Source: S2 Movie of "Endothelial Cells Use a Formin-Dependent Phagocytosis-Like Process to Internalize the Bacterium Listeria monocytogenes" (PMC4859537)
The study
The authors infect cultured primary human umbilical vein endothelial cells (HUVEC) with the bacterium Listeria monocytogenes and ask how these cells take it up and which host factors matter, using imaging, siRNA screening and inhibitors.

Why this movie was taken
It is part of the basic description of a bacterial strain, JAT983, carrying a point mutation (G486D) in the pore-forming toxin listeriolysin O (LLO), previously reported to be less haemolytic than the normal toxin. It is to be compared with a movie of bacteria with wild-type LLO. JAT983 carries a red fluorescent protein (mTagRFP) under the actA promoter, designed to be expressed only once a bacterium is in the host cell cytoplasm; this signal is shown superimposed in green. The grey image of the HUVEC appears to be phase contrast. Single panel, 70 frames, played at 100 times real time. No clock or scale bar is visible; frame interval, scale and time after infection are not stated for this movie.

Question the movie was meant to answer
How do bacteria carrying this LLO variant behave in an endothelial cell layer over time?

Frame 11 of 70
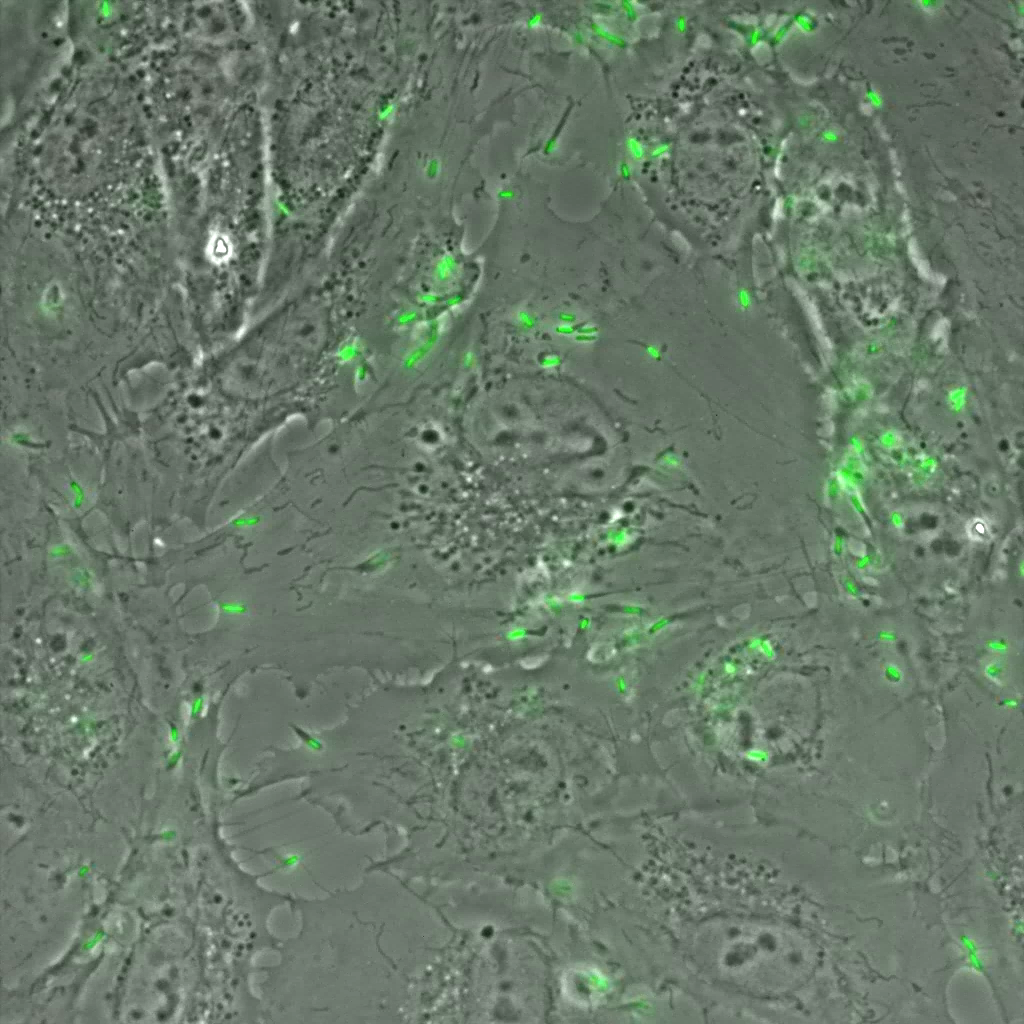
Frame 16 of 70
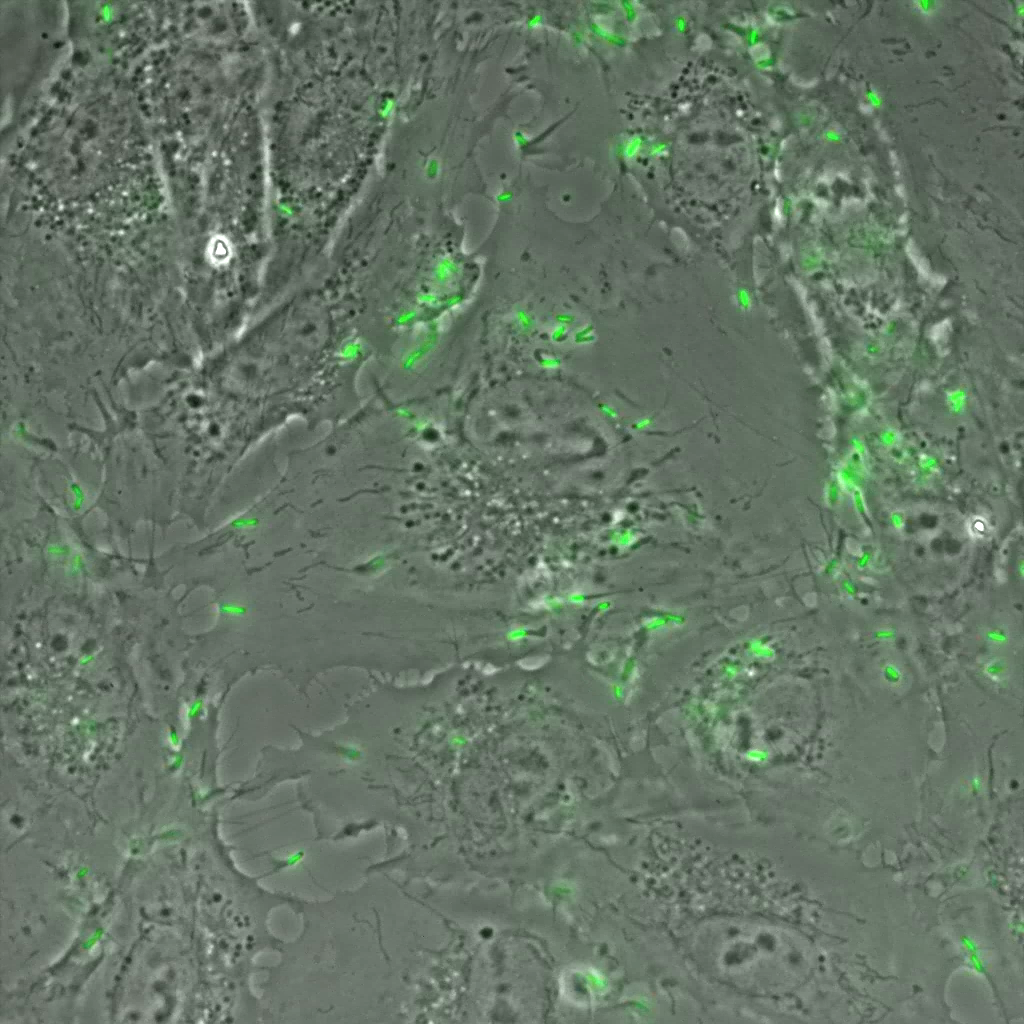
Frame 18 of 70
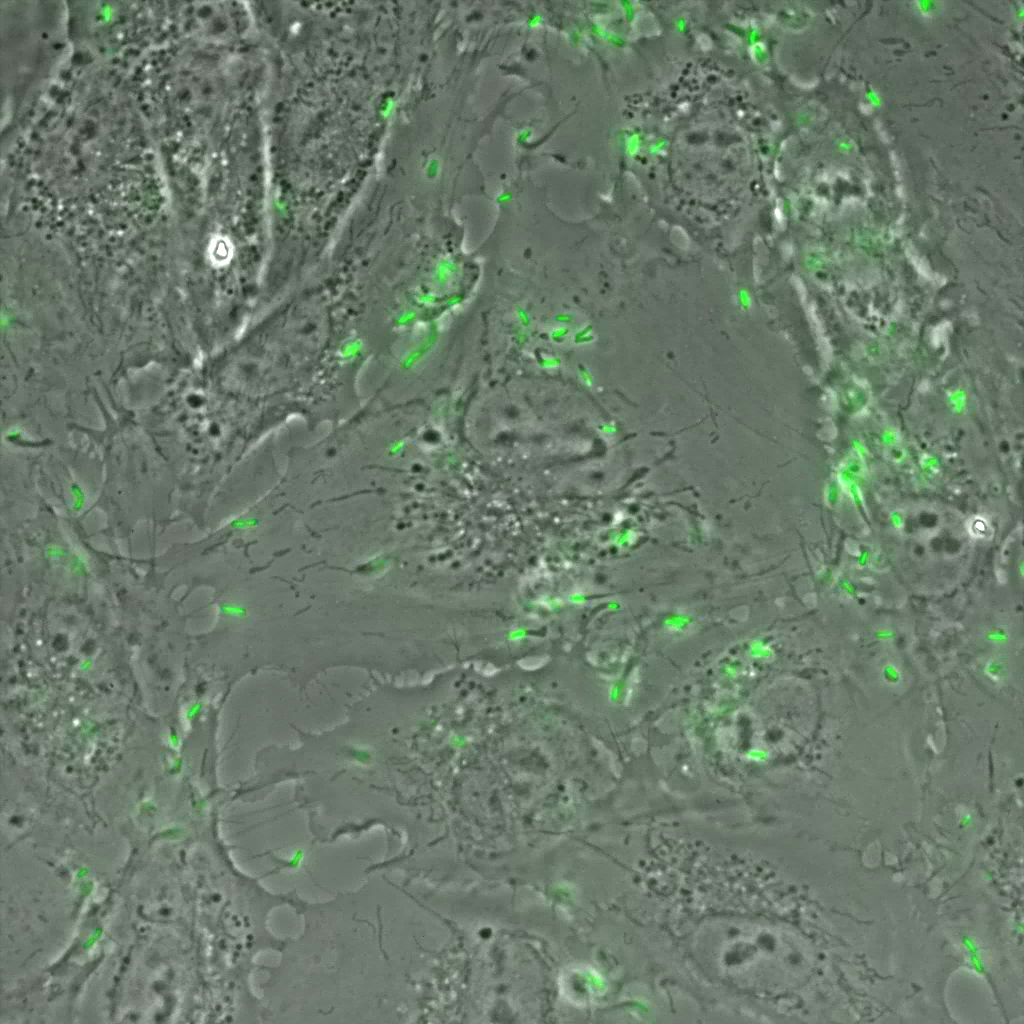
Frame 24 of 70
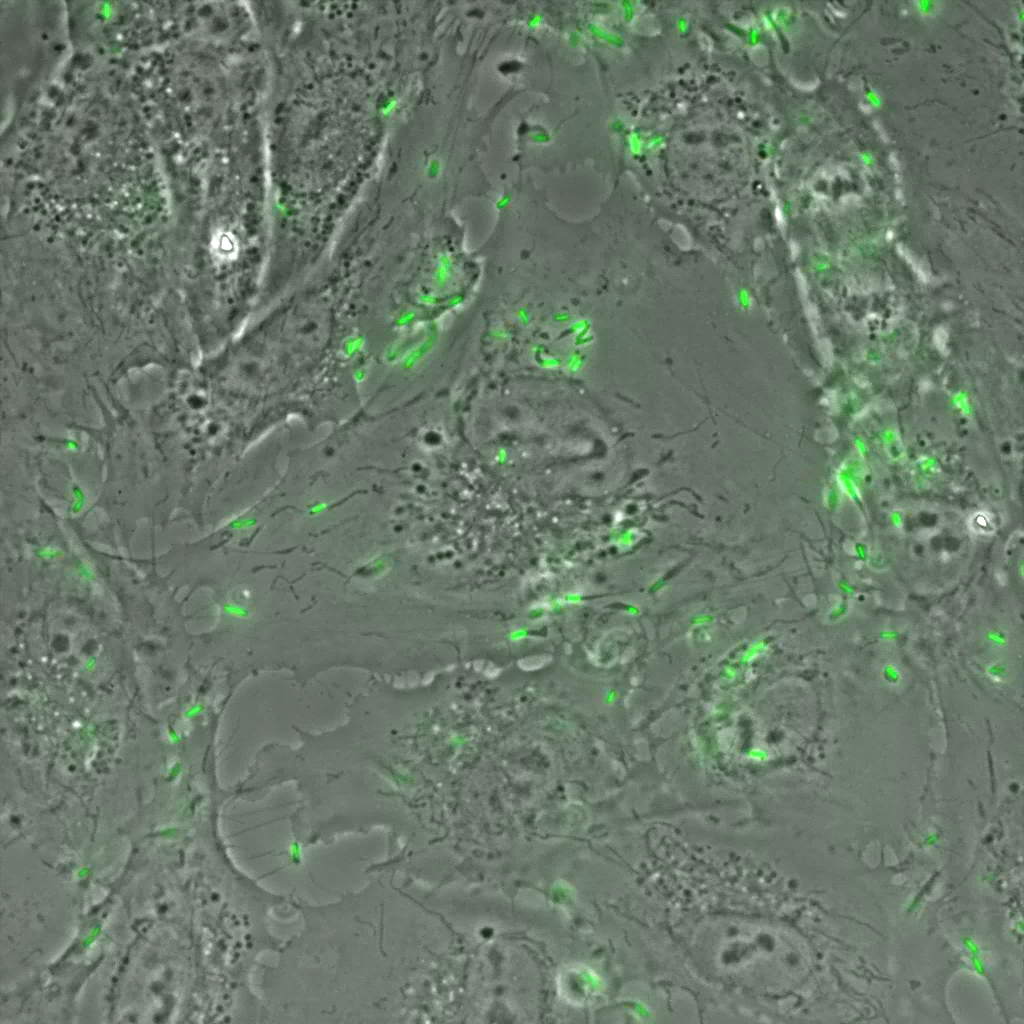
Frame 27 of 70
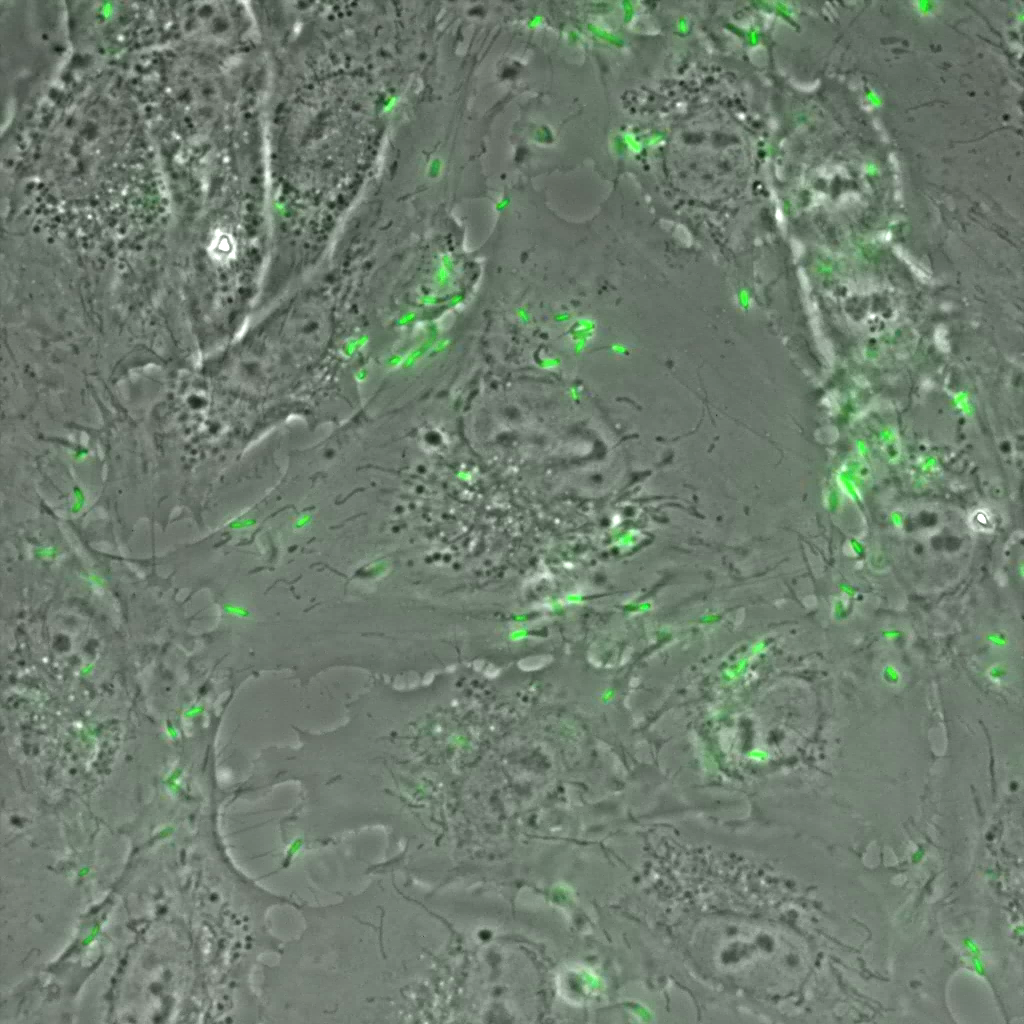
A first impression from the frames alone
The rods that circle all turn the same way. The notes treat each loop as individually curved propulsion. Taken together, the sustained circlers around the central nucleus share one handedness. The first rod to leave the cluster (about frames 8-24), the two later leavers and the small-lap rod on the left all run clockwise in the image: rightward, down, leftward, then up. The rod that drops over the nucleus at frames 27-34 also bends this way. Listeria trajectories that curve and circle are known, but a purely random tail asymmetry should give both senses. A shared sense could come from a chiral actin tail or torque in a thin layer where each rod keeps the same face down, or from the shared host geometry. Gentler arcs are mixed: a blurred rod right of the nucleus at frames 64-70 and a rod at the far right at frames 54-70 bend the other way. Any bias may therefore be limited to persistent circlers in this one cell, and the sample is very small.

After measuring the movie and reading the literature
Three circling bacteria, one direction, probably by chance
In one infected human vessel cell, all three Listeria bacteria that circle repeatedly go clockwise, but other bacteria in this movie and in others bend the opposite way (5 clockwise and 6 counterclockwise clear turners in all), so there is no sign of a general preferred direction.

The tests that would decide this were not possible: turning sense over many cells, depth within the cell, and tail forces. The one that could be run, signed turning of every trackable rod, came out against a shared handedness.

Listeria inside a host cell is pushed by an actin tail, and a rod pushed slightly off its axis runs in a curve. The first reader saw rods circling one HUVEC nucleus, all clockwise.

Those loops are real. Three of three sustained circlers in this one cell turn clockwise, for 1.8, 2.2 and 2.7 laps, at every smoothed step. Drift is about 4 px, against radii of 22-48 px.

The rods are fewer than reported. The first to leave the cluster (frames 8-23) curves back to it, and at frame 26 a rod emerges on the same circle. The passes are 16 frames apart, like rod B's lap of 15. This is very probably one rod, though it overlaps another in frames 24-25. The rod that drops over the nucleus turns 41 degrees, so is no circler. Rods A and B left the same cluster and may not be independent. Three alike happens one time in four.

Elsewhere the sense is mixed. In the same movie a rod at lower right makes a counterclockwise half loop, and two other rods turn more than 90 degrees counterclockwise. In S1 the largest arcs are counterclockwise, with a gentler clockwise one. S4 is a crop of S1 and holds a tight clockwise circler, so that field has both senses. In S3, wild type, two arcs are counterclockwise, perhaps one rod. S5 is too coarse. The total is 5 clockwise and 6 counterclockwise. The rule was set afterwards; adding doubtful slow tracks makes this movie lean clockwise, 8 of 13, still within chance.

So a rule that all circlers turn one way fails, while a weak bias remains possible. The simplest account is curvature particular to each rod, matching three times by chance; the mechanism is inferred. Shared geometry remains possible for A and B, whose loops overlap, although another rod crosses this nucleus without circling. A bias by cell or membrane face is not excluded.

I found no report of turning sense in the passages read, Fig 1, S2 Fig or S3 Table. The nearest paper opened, PMC2699634, treats speed. That curved and circling Listeria paths are known rests on established knowledge, not a paper opened here.

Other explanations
1. Host geometry (thickness or cytoskeleton near the nucleus) guides A and B (about 22%). For: overlapping loops, B's later lap nearly repeats the earlier one. Against: rod 96 crosses the nucleus without circling (-58 deg), 126 drops nearly straight, and C laps another centre. Untested: needs z or cytoskeleton images.
2. Bias set by membrane face or by the individual cell (about 5%). For: three clockwise in this cell; S3 arcs in one cell both counterclockwise. Against: the S1/S4 field holds both senses (that they lie in one cell is inferred); S3 arcs may be one rod. No z data.
3. A general chiral tail torque (about 3%). For: chirality of Listeria tails is recalled from older literature, not opened. Against: the version in which every rod turns one way is contradicted by 6 of 11 clear turners. A weak bias is not excluded.
4. Artefact: drift is too small and a mirror flip would reverse all rods of a movie alike; camera orientation across movies is unknown, so only comparison within a movie is secure. Linking did inflate the first reader's count.

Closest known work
Nearest paper opened: PMC2699634 (by keyword), Listeria ActA polarity, speed and simulated trajectories. Same: actin-based motility of this bacterium. Differs: the passages returned concern speed, not circling or turning sense. Abstract openings only: PMC3486854 (2D motion of actin-propelled ellipsoidal beads), PMC3891563 (baculovirus comet tails), PMC4438609 (swimming E. coli circling near surfaces, flagellar). Leads from memory, not tested: Listeria long-axis rotation, helical tails, kinematic models giving circles. Left as new: only three same-sense circlers in one cell, which chance would give one time in four.

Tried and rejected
'All circlers clockwise' as a general rule: contradicted by counterclockwise tracks in S2, S1 and S3. Four or five rods: reduced to three. Slow or jostling S2 tracks (99, 140, 192, 242, 245, 296, 62) set aside as unreliable, which removes more clockwise than counterclockwise ones. Slow S1 tracks near granules set aside too; counting every S1 track of at least 90 deg gives 5 clockwise (377, 946, 846, 644, 332) and 5 counterclockwise (1080, 1106, 521, 1288, 967). S1 988, probably the continuation of 521, bends both ways (-38 net) and is not counted. S4 as an independent repeat: rejected. Not runnable: z-position, tail force, many cells, cell extract, camera orientation.

